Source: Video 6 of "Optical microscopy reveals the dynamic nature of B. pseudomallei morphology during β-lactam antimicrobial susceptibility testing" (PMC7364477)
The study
The authors use automated optical microscopy (oCelloScope) to film living Burkholderia pseudomallei, a Gram-negative bacterium, in broth with or without β-lactam antibiotics. They compare cell shape, cell length and growth in drug-resistant and susceptible strains.

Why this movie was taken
It follows the imipenem-susceptible strain 724644 in broth containing imipenem at one quarter of its minimal inhibitory concentration (MIC 2 µg/ml, so about 0.5 µg/ml), at 35 °C. There is no fluorescent marker; cells are seen by contrast against a grey background. Right: the microscope image of one well, the best-focused of 10 tilted-plane images per time point. Left: the software's normalised growth value (SESA), based on the surface area covered by detected objects, not a cell count, against elapsed time (hh:mm). Readings are every 20 min, from 0 to 20 h. No scale bar is shown.

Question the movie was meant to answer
How do the shape and amount of these bacteria change over time, if at all, in imipenem below the MIC?

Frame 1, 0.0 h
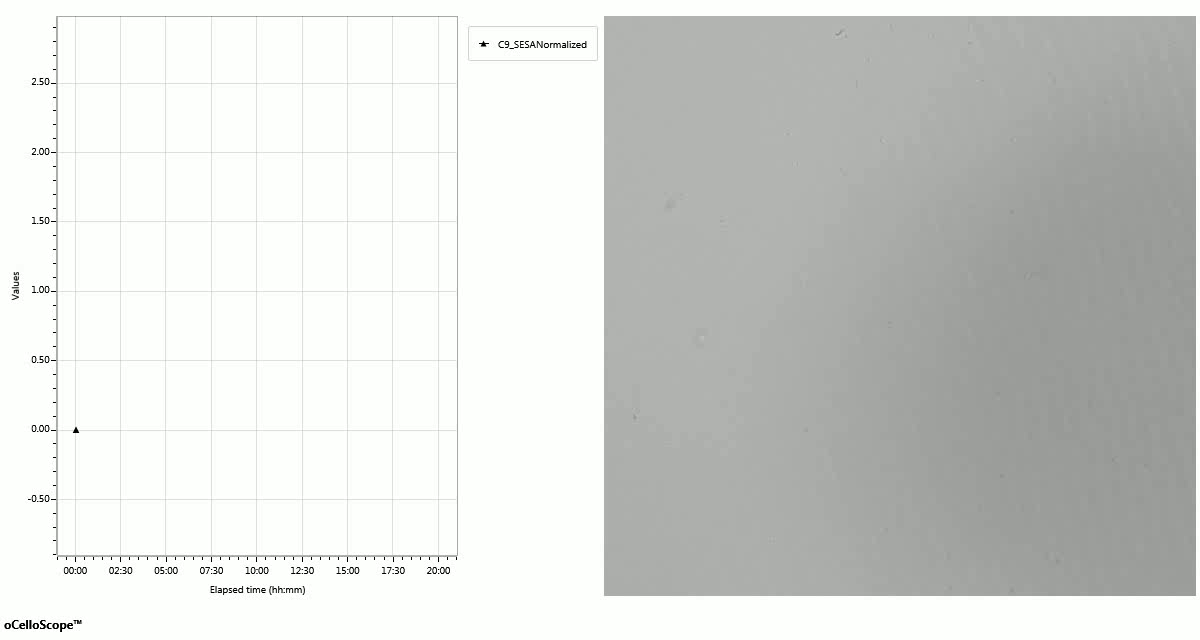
Burkholderia pseudomallei is a Gram-negative rod that keeps its shape with a thin peptidoglycan wall lying between its inner and outer membranes. To grow, a cell inserts new wall along its sides; to divide, it builds a septum across its middle. Penicillin-binding proteins (PBPs) cross-link both kinds of wall, and imipenem acylates these enzymes. In other Gram-negative rods, blocking the septal enzyme PBP3 gives filaments, while blocking PBP2, a favoured imipenem target, gives rounded cells; broader inhibition can lead to bulging and lysis. Which enzymes are hit here cannot be read directly from an unlabelled movie, only inferred from shape. At a quarter of the MIC, this susceptible strain should have enough working PBPs to keep growing, but perhaps with altered form, and any β-lactamase it makes could lower the dose over time.

At the start, the bacteria are a sparse inoculum that has not yet built up biomass: only a few tiny, scattered specks stand out from the broth, and the normalised growth value sits at its baseline of zero. Some specks are probably single short cells, but they are too small to separate from debris or to judge for shape. No drug effect is visible yet.

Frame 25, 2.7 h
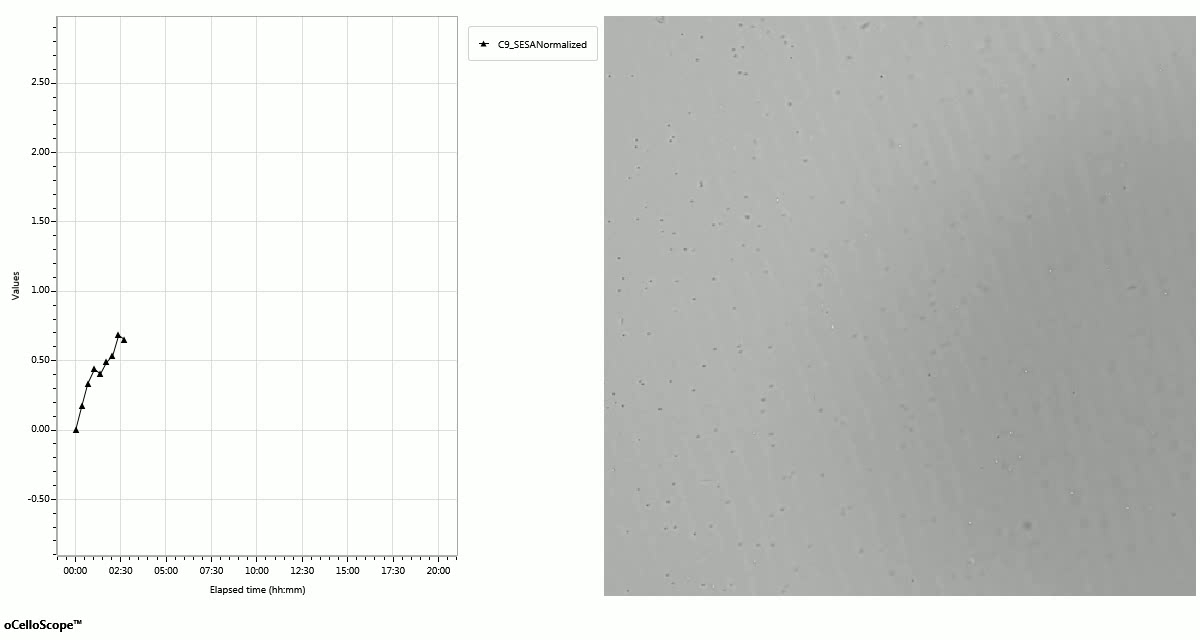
The bacteria are becoming larger and darker without lengthening, so imipenem has not stopped them building mass but may already be altering their shape. The growth value climbs to about 0.68 at 2.3 h and dips to 0.65. It behaves like a base-10 logarithm of covered area, so the peak is nearly a fivefold increase.

Part of the first-hour rise (to about 0.43) probably reflects cells settling into focus, although small bodies do roughly double in number. After that, enlargement contributes as well as number: between 1.0 and 2.3 h, bodies in the sharpest part of the well rise by only about a third, while the average body gains about a quarter in area and most of its earlier contrast again. Strongly dark bodies go from a handful to about half of those visible. Two fixed reference bodies there hardly change contrast, so a focus shift is not the likely cause.

The bodies stay compact, about 1.4 times longer than wide, with no filaments, so there is no sign of a strong PBP3 block. Compact swelling fits side-wall failure from PBP2 inhibition; in B. pseudomallei imipenem is reported to lyse cells rapidly, and spheroplasts are the form expected when it binds PBP2 (PMC6299660). Cells enlarging before division, or lying in pairs, remain alternatives, since single outlines are barely resolved.

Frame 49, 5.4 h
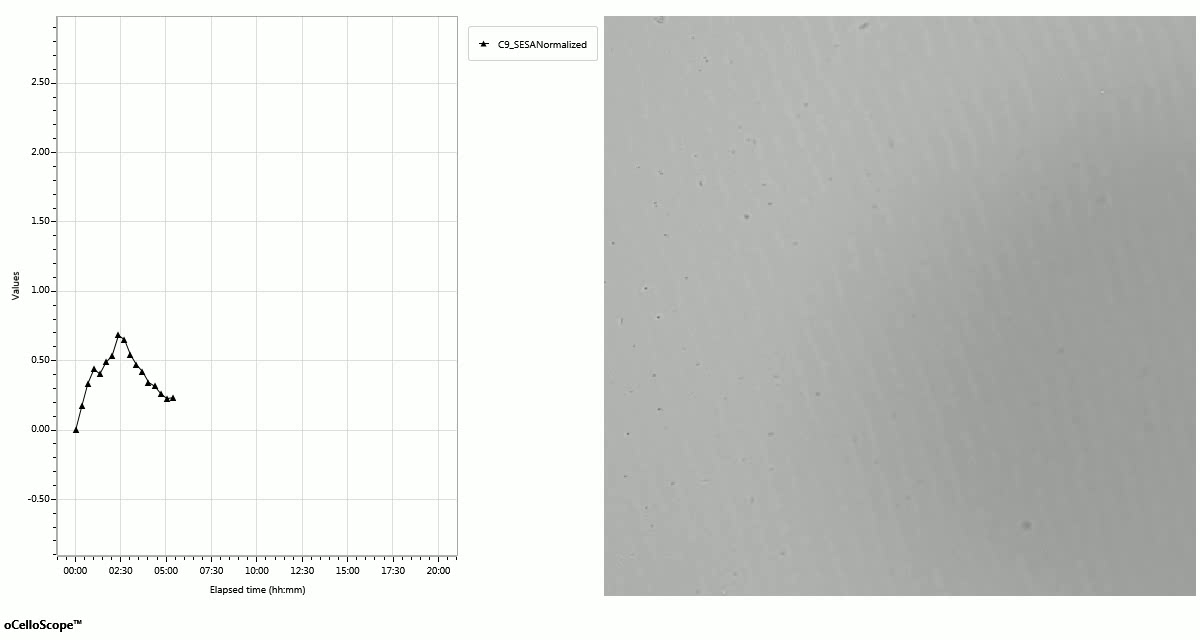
The population is now losing detectable cells, and the enlarged, dark ones go first. The growth value falls from about 0.68 at 2.3 h to about 0.22 at 5 h, nearly a threefold loss of covered area, while visible bodies drop by almost two-thirds and strongly dark ones by about four-fifths. The slight drop at 2.7 h was therefore the start of a real decline.

Swelling followed by disappearance is what imipenem lysis would produce: with PBPs acylated, wall-cutting enzymes weaken the wall until turgor bursts the cell. Rapid lysis of B. pseudomallei in imipenem has been filmed in other strains (PMC6299660). No single cell is followed through bursting here, however, and readings 20 min apart would miss it. Cells of this flagellated species could also swim out of focus, but fixed bodies keep their contrast throughout, so a general loss of focus does not explain the fall.

The remaining bodies are compact, without filaments. The last two readings are level, too few to call recovery.

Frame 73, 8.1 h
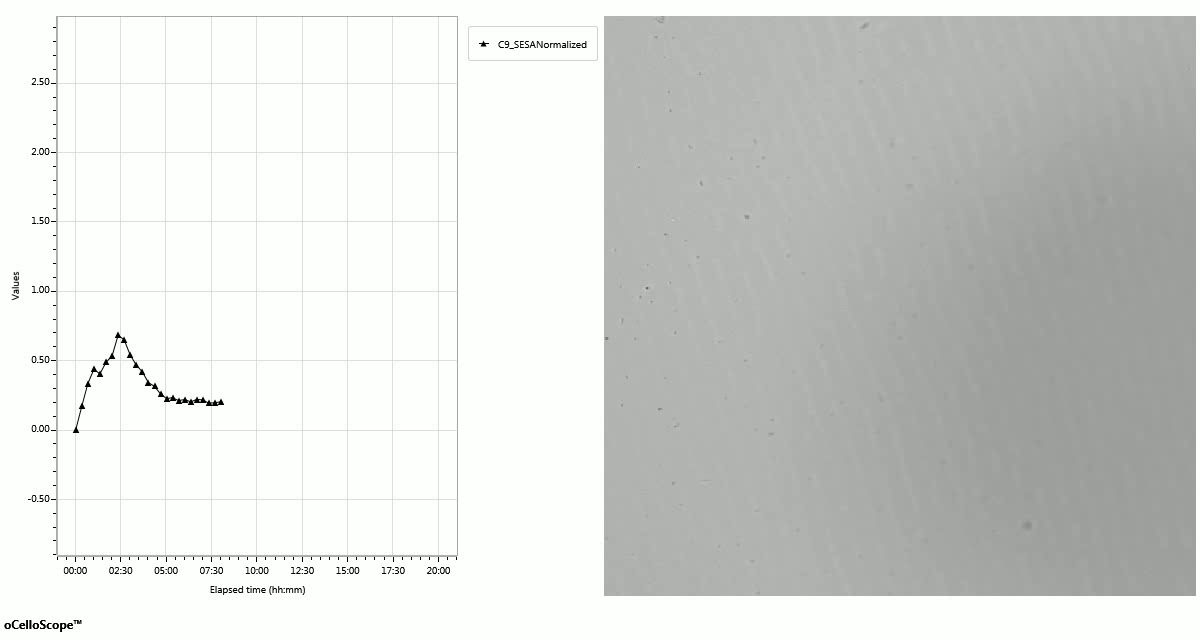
The bacterial population has stopped losing detectable area and is not visibly recovering. The growth value stays at about 0.19 to 0.22 for three hours, so the level readings at 5 h were the start of a plateau. It is still slightly above the starting value, so this level is low but not empty.

The make-up of the remnant is changing beneath the flat value. Visible bodies reach a minimum at about 6.3 to 7 h and then edge upward, while the last strongly dark, enlarged ones become rare and small, faint bodies like those of the inoculum more than double by 8 h. The numbers are small, so this is only a hint that enlarged cells are finishing lysis or fading while a few normal-sized survivors multiply. A few compact bodies hold their places and are probably stuck cells or debris; others appear or vanish between readings, as drifting or swimming would produce. None lengthens into a filament.

Imipenem degrades progressively in solution at 37 °C, though loss of activity against other Gram-negative rods was marked only after about a day (PMC13406044), so a falling dose is plausible here but not shown; any β-lactamase would speed it.

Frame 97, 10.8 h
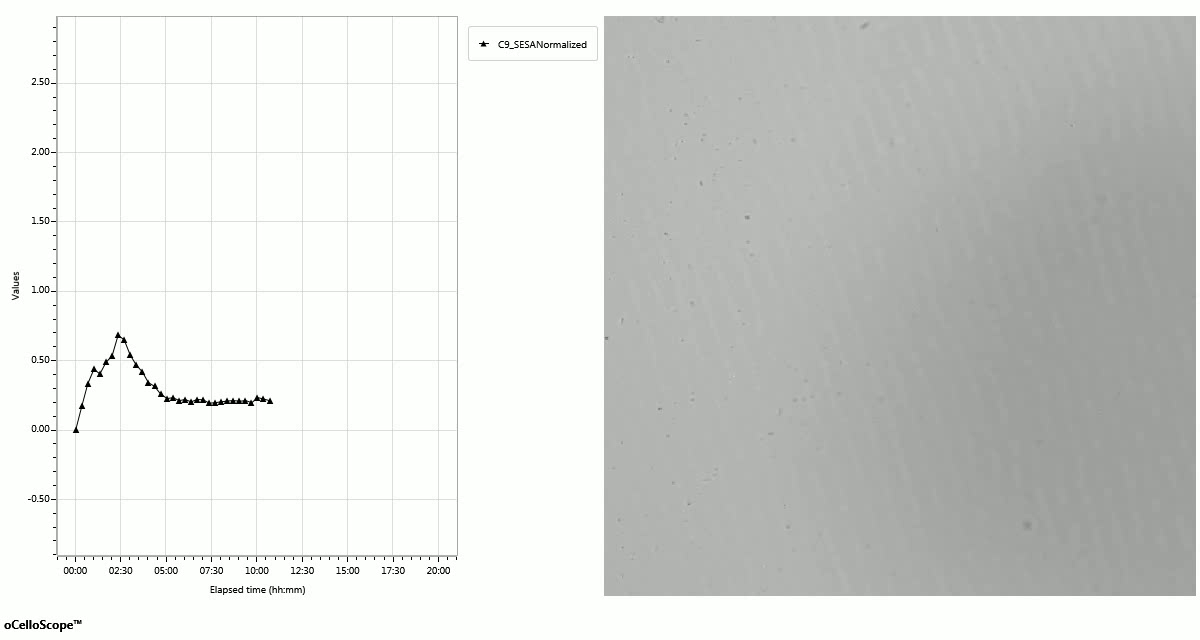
The bacteria show no net change in covered area, but the number of cells has probably begun to rise beneath the flat value. The growth value stays near 0.20 to 0.21, and a brief rise to about 0.23 at 10 h falls back within two readings. Over the same time the visible bodies increase by about 40% from 8 h, to roughly twice their number at the 6 to 7 h minimum. The additions are small and faint, resembling the starting cells and unlike the enlarged, dark bodies of 2 to 3 h. Fixed bodies are no fainter, so defocus does not account for this.

The plateau is therefore better read as a turnover, with the last enlarged cells gone or fading and a few survivors multiplying, than as a population wholly at rest. B. pseudomallei without drug doubles in about 46 min at 37 °C and 90 min at 30 °C in rich broth (PMC6004011), so these survivors are probably still slowed, or were very few to begin with and are hidden by a background of debris and dead cells. A darker body near 10 h could be a passing cell or clump. No filaments or obvious swelling appear.

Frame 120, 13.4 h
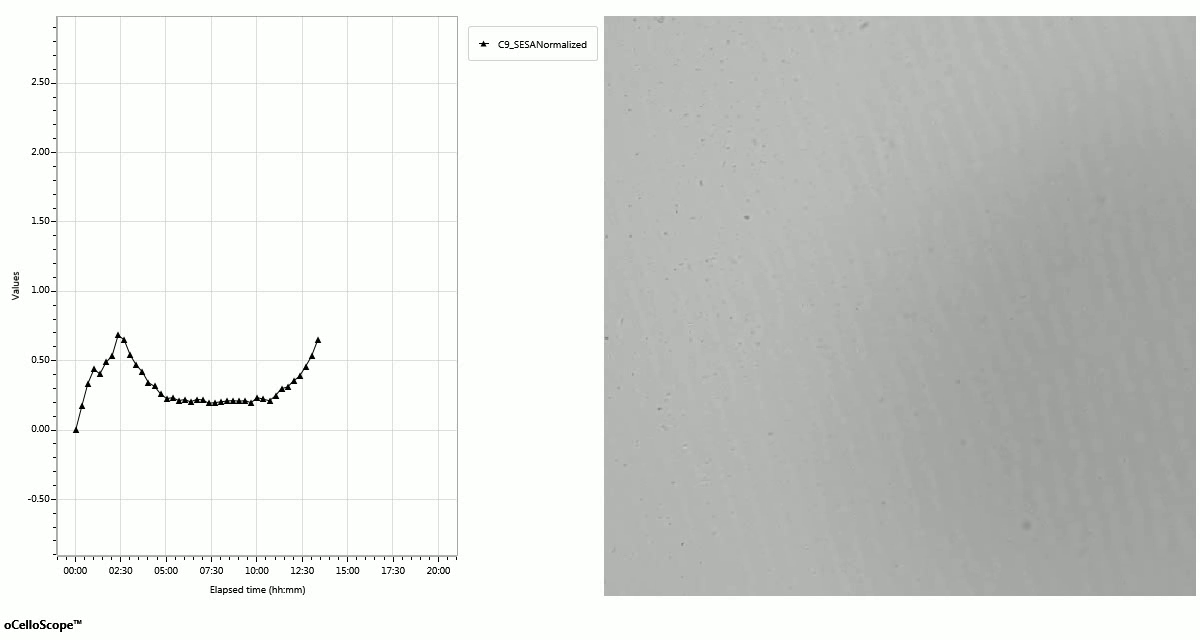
The surviving bacteria are now clearly multiplying in the imipenem broth. The growth value climbs from about 0.21 to 0.65 over eight consecutive readings, far beyond the plateau's flicker, and visible bodies in the sharpest part of the well triple, continuing the slow rise in number that began during the plateau.

Because the value follows the logarithm of covered area, its steepening means that the whole population's proportional growth is speeding up. Over the last hour, area doubles in roughly 1.2 h. A growing minority emerging from a static background of debris and dead cells would give this curve without any cell changing its rate; cells recovering from wall damage could do so too.

The same growth value at 2 to 3 h was made by fewer, larger, darker bodies. It is now made by about twice as many small, faint ones, similar to the starting cells, with no filaments. The survivors thus appear to divide about as fast as they grow and no longer swell. Imipenem decay, with or without β-lactamase, may have freed enough PBPs for normal wall synthesis; tolerant or mutant survivors could look the same. In other Gram-negative rods, spheroplasts formed in a carbapenem can regain rod shape once the drug is removed (PMC12880740), but no such reversion is seen here.

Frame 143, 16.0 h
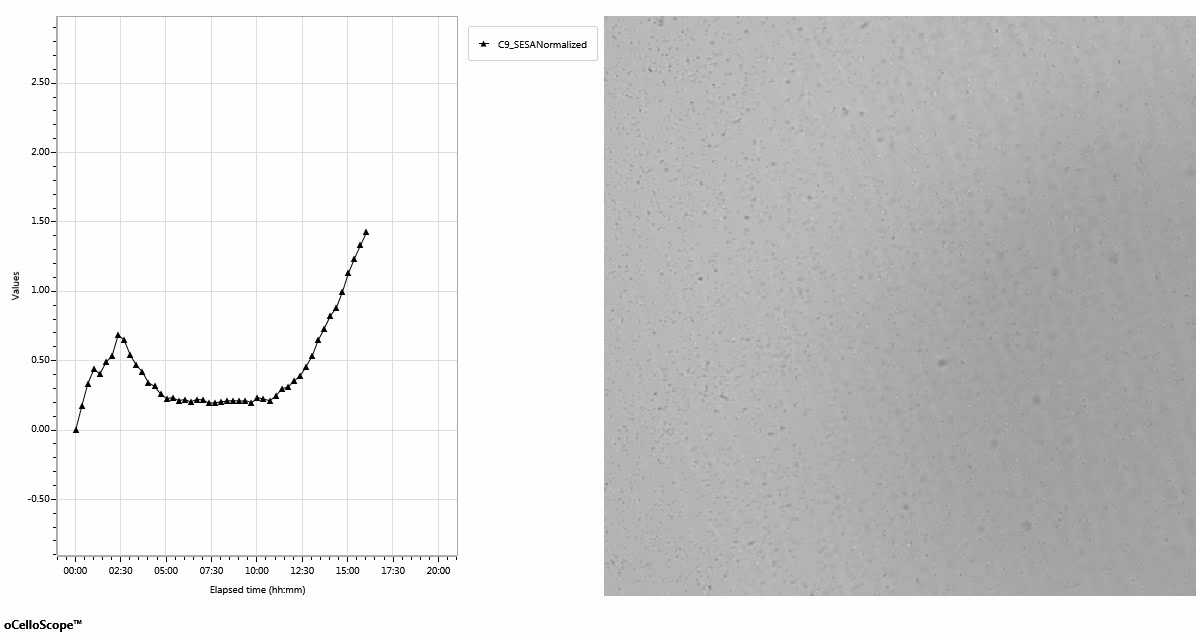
The regrowing bacteria are in steady exponential growth and now far exceed the early peak. The growth value climbs from 0.65 to about 1.42 without a dip, about 0.1 per reading, as small bodies become much denser through the broth. Because the value behaves like a base-10 logarithm of covered area, this nearly straight climb means a constant doubling time of about one hour. Visible bodies in the sharpest part of the well rise about fivefold in the same time, a doubling time of about 1.1 h, so the gain comes from multiplication and not from swelling.

That pace lies within the drug-free range reported for this species at nearby temperatures (PMC6004011), so whatever imipenem remains holds these cells back little. The movie cannot distinguish drug loss from tolerance or resistance.

Most bodies remain small and short, close to the starting size, with no clear filaments, so septum formation still appears to match elongation. The enlarged dark bodies that dominated at 2 to 3 h are now a small minority of the population. A few blurred, darker bodies are appearing, too indistinct to tell clumps from single cells.

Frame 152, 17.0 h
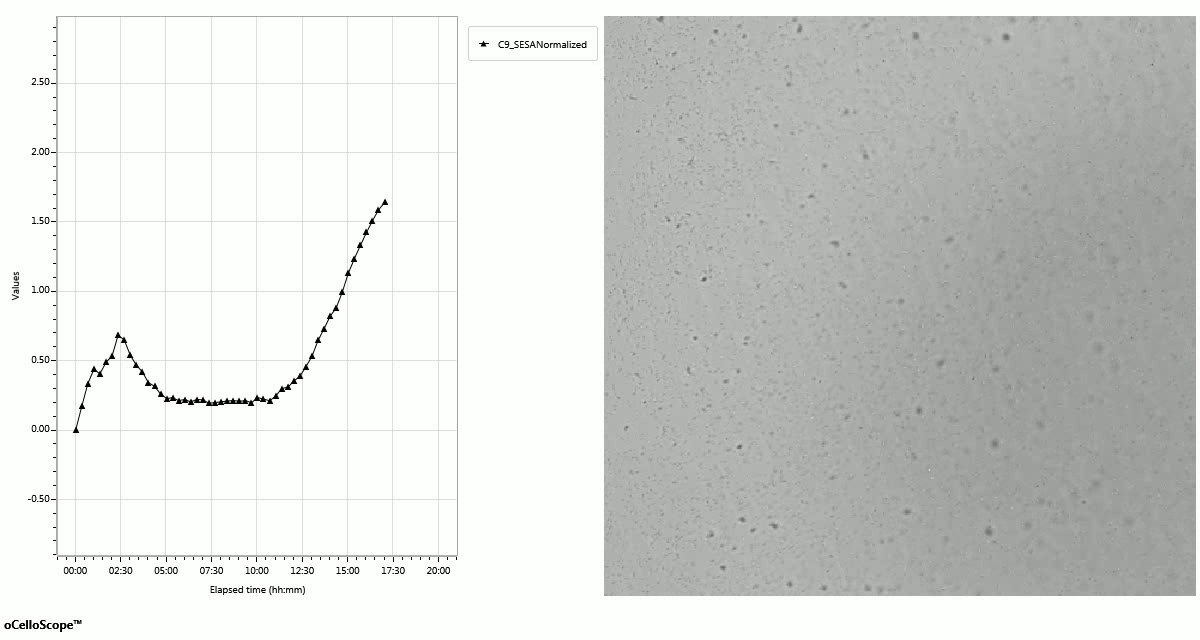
The bacteria are still adding biomass, but more slowly, and some now seem to be gathering into clumps. The growth value rises from about 1.42 to 1.64, in steps that shrink from roughly 0.08 per reading to about 0.06. On its logarithmic scale the doubling time has lengthened from about one hour to roughly 1.4 h. This is a slight bend over only three readings, and could reflect slower growth, perhaps as nutrients or oxygen run down, or crowded cells being undercounted.

Larger, darker bodies appear among the small ones, and several stay in place and darken over successive readings. They are probably aggregates or microcolonies that have settled or attached, since B. pseudomallei readily aggregates and forms biofilm. Cells rounded by PBP2 inhibition would be an alternative, but single cells cannot be resolved inside these bodies, and a change in focal plane could add to their contrast. The small bodies remain dense and short, without clear filaments, so there is still no sign of a division block.

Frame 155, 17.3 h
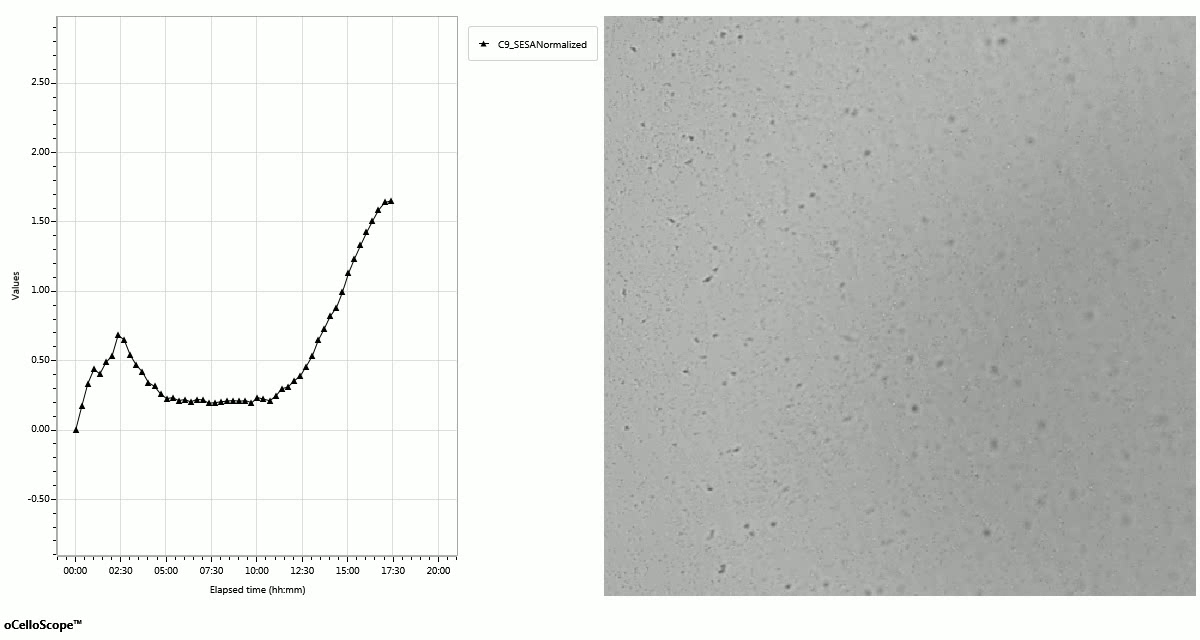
The bacteria add almost no detectable biomass at this reading: the growth value edges from about 1.64 to 1.65, after steps that had already shrunk to about 0.06. This fits the slowing seen earlier, but one nearly level point could be a small fluctuation and does not establish stationary phase. Nutrient or oxygen limits, or undercounting of small cells as they crowd or join clumps, remain possible causes. Nothing suggests a second wave of lysis.

Most of the larger bodies hold their places, shifting only slightly, which supports settled or loosely attached clumps over freely swimming cells. Some gain or lose contrast, and a few appear or fade, so not all are stable. One compact dark body now looks slanted, with another just beside it. This is probably a clump rearranging or being joined by cells, although a dividing or elongated cell cannot be excluded at this resolution. It is too short and isolated to indicate a division block.

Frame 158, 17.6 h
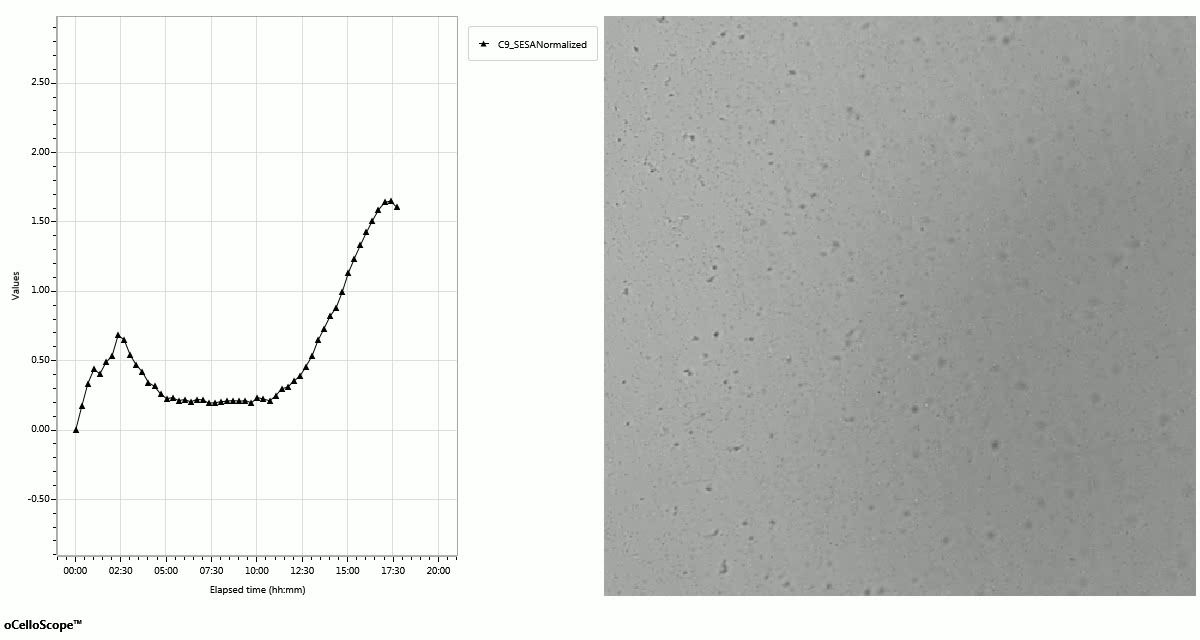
The regrowing bacteria have stopped gaining detectable biomass: the growth value slips from about 1.65 to 1.60, its first fall since regrowth began. After the shrinking steps and the nearly level point, this strengthens the case for real slowing, perhaps as cells approach stationary phase with nutrients or oxygen running short. It is still a single small dip, so it does not establish a decline.

Net loss of cells is not the likeliest cause. The broth looks darker across one side of the field, and many small bodies there are fainter, so a turbid culture or a shift in focus or lighting could hide cells from an area-based measure. Renewed lysis by imipenem is harder to explain after hours of growth in a drug that has probably been decaying, and no cell is seen swelling or bursting.

Several larger bodies persist near their earlier places while others fade or appear, as expected of loosely settled clumps. No filaments are evident.

